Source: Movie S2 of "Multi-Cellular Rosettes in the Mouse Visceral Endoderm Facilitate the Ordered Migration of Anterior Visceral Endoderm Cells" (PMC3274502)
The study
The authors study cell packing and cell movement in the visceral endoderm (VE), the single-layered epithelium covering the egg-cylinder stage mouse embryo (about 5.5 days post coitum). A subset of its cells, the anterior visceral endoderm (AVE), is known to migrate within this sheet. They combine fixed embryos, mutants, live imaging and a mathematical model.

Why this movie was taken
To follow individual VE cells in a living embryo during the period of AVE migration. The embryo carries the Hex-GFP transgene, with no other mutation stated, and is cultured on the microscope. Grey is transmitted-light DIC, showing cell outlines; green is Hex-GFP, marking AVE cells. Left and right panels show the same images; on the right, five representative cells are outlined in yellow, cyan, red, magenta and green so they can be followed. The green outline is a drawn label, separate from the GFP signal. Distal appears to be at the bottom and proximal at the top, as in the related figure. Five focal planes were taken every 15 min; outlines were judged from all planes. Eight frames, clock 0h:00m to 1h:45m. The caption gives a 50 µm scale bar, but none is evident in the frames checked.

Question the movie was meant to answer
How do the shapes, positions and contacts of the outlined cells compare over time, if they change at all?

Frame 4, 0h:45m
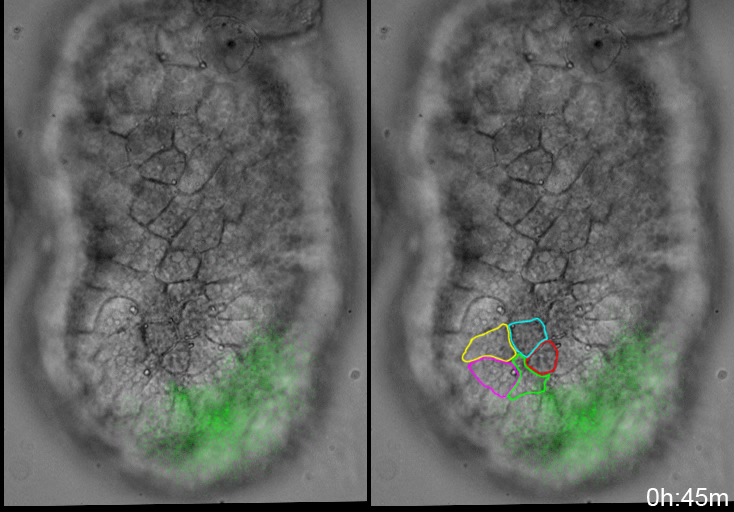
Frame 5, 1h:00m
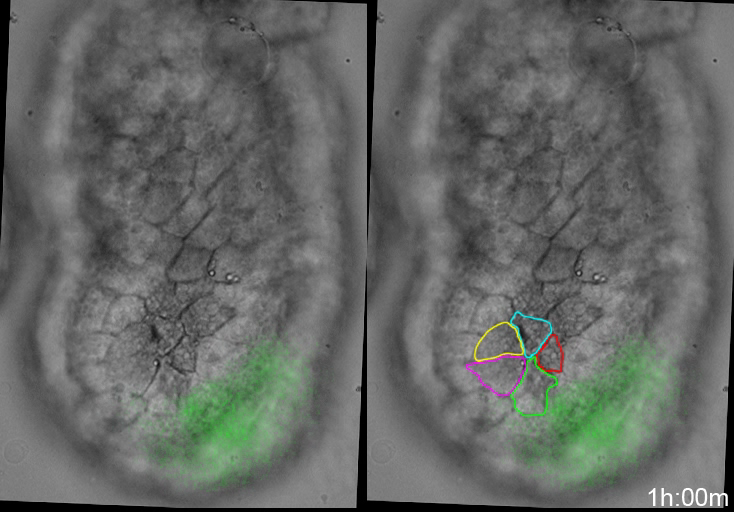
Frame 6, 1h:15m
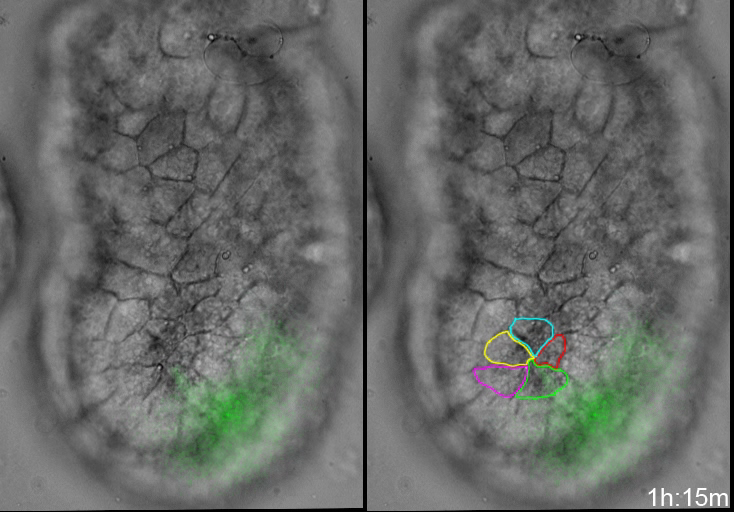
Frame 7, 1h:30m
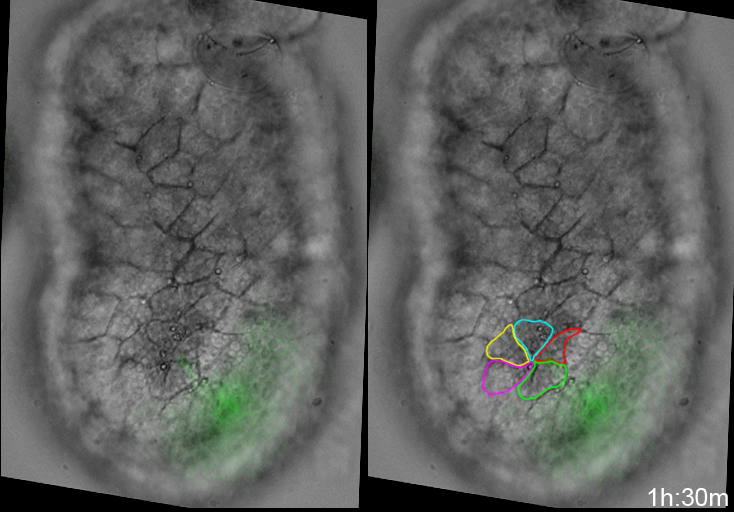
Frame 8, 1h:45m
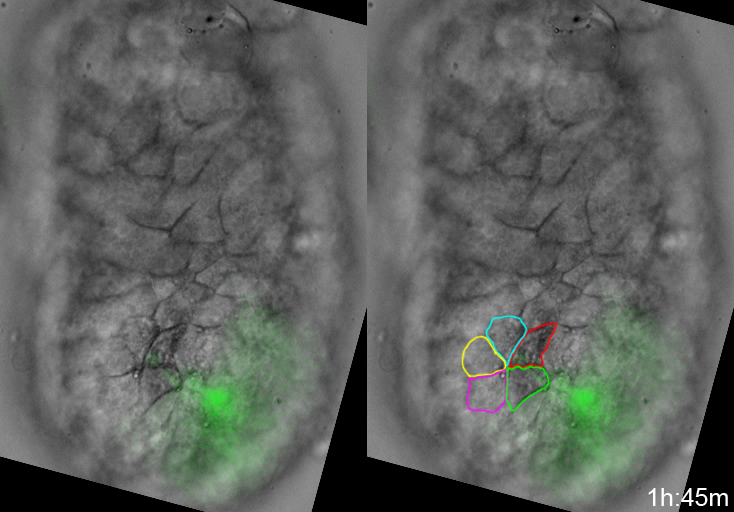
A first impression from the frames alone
Five-cell rosette forms stepwise and holds for at least 30 minutes without resolving. The frames show the outlined cells nearly meeting at 1h:00m and sharing one vertex, or nearly so, from 1h:15m to 1h:45m, while their outer edges keep changing. Rosettes in elongating epithelia are known as contractile intermediates that resolve into new neighbour pairs. Here no new pair appears by the end. Inference: the vertex may be a semi-stable structure that absorbs strain without committing to a neighbour exchange. Outlines are hand-drawn and sampled every 15 min, so tiny junctions or brief cycles of resolving and re-forming could be missed.

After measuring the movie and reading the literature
Five-cell rosette persists, but its centre may shift
In one living mouse embryo, five cells of the outer layer changed neighbours until they met almost at one point, and they had not come apart when the movie ended, as the paper reports; a second embryo suggests that such groups stay together while short contacts at their centre open and close.

Visceral endoderm cells must rearrange without tearing while the AVE migrates. The first reader saw five of them form a rosette stepwise and hold it for at least 30 minutes, and proposed a semi-stable vertex that absorbs strain.

What went against this comes first. No movie here measures force, so strain absorption is untested. The single point is drawn in 2 of 8 frames, which gives a strict hold of at least 15 minutes; at 1h15 a short central edge remains. The raw DIC never shows all five arms in one plane. And in Movie S3, the only other live movie, the centre reopens after closing.

What holds is the convergence. The smallest circle touching all five outlines shrinks from 11.7 to 3.0 px, about 5 to 1.2 µm by the Fig 4 bar. Ordinary three-cell vertices give 1-2 px, so the last two frames are near the drawing limit and earlier ones are not. Neighbours did change on the way: red and magenta separated, and green, initially distant, reached yellow and cyan at 0h45. No further exchange is seen in the two strict frames.

In Movie S3 six cells stay grouped from about 1h30-1h45 to 3h15. The centre is a tight point in 2 of the 7 frames with all six outlines from 1h45. Orange touches yellow at 2h00 and 2h15, green touches magenta at 2h30 and 3h00, and at 2h45 and 3h15 all meet. The 3h00 edge, 23.5 px long, is visible in unmarked DIC. I earlier put these openings down to colour errors; that was wrong. So 2 of 2 groups persist, while at least one centre appears to move. Tracing and focus errors remain possible.

The source paper already contains the main finding: five rosettes in four of five embryos, formed by intercalation, none resolving. It suggests static or slowly resolving structures and proposes buffering from simulations and PCP-disrupted embryos. Rosettes per embryo rise from 5.5 to 11.7 by 6.5 dpc. I found no plot of central contacts. Reversible exchange inside an unchanged cluster outline is known in the fly notum (PMC5703647), and stalled vertices are modelled in PMC11500814.

I conclude that persistence of the group is real at 15-minute sampling and is the authors' own result, that a fixed vertex is doubtful, and that the strain idea is open. A fluid centre is the small remainder worth checking, with membrane imaging every one to two minutes.

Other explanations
1. The centre keeps exchanging short contacts while the ring stays together. For: S3 goes from orange-yellow contact (2h00, 2h15) to green-magenta (2h30), point (2h45), green-magenta 23.5 px (3h00), point (3h15), with raw DIC support at 3h00. Against: clear in 1 of 2 rosettes; hand tracing; focus differs between frames; S2 changes are mostly near line width. About 0.4. It refines group persistence.
2. Movie too short: resolution is slower than formation. For: 15 min strict hold, and the authors offer this. Against: S3 stays grouped about 90 min, and rosettes per embryo rise from 5.5 to 11.7 by 6.5 dpc. About 0.4; compatible with the above.
3. Tracing or focus artefact. For: no single plane shows all five arms, and S3 openings may be partly tracing error. Against: five planes were used, and ZO-1 staining shows rosettes. About 0.1 for rosette existence; about 0.4 for the central flicker.
4. Death or division. Against: all 5 tracked S2 cells persist; the paper saw neither causing rosettes. <0.05.

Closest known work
PMC3274502 (source, opened): nearest; same embryo, same rosette, same non-resolution, same buffering idea. Left over: the per-frame vertex radius and the order of central contacts, including S3 reopening. 
PMC5703647 (opened at reversibility passages): in the fly notum, neighbour exchanges are reversible and repeat without changing the outer edge of the four-cell cluster; close to the fluid-centre reading, but four-cell vertices in another tissue. 
PMC11500814 (opened): theory of stalled vertices; cites fly rosettes lasting up to 15-40 min and reversible T1s. 
PMC4216468 (review, opened at 'rosette'): repeats the VE result. 
PMC11511681 (opened, no 'rosette' match) and PMC6553843 (opened): later AVE imaging; nothing on rosette lifetime in what was returned. 
PMC8211246 (abstract only): delayed T1 theory.

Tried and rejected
My first report blamed the large S3 radii (9-13 px at 2h15, 2h30, 3h00) on colour errors; enlarging the tracings showed real drawn edges, so that explanation is withdrawn. A strict hue segmentation broke at blended lines and is not used. In a check, yellow-green and cyan-green 'contacts' in frame 2 are colour-blend errors. In a check some three-cell values of 1.0 px (e.g. yellow-red-magenta in frame 4) are also blends, so only the general 1-2 px floor is used. S3 edge lengths are hand-read from one zoom, in px, without a checked scale. Cyan is not outlined in S3 at 1h30. Raw DIC at the other S3 openings is too unclear to confirm each edge.

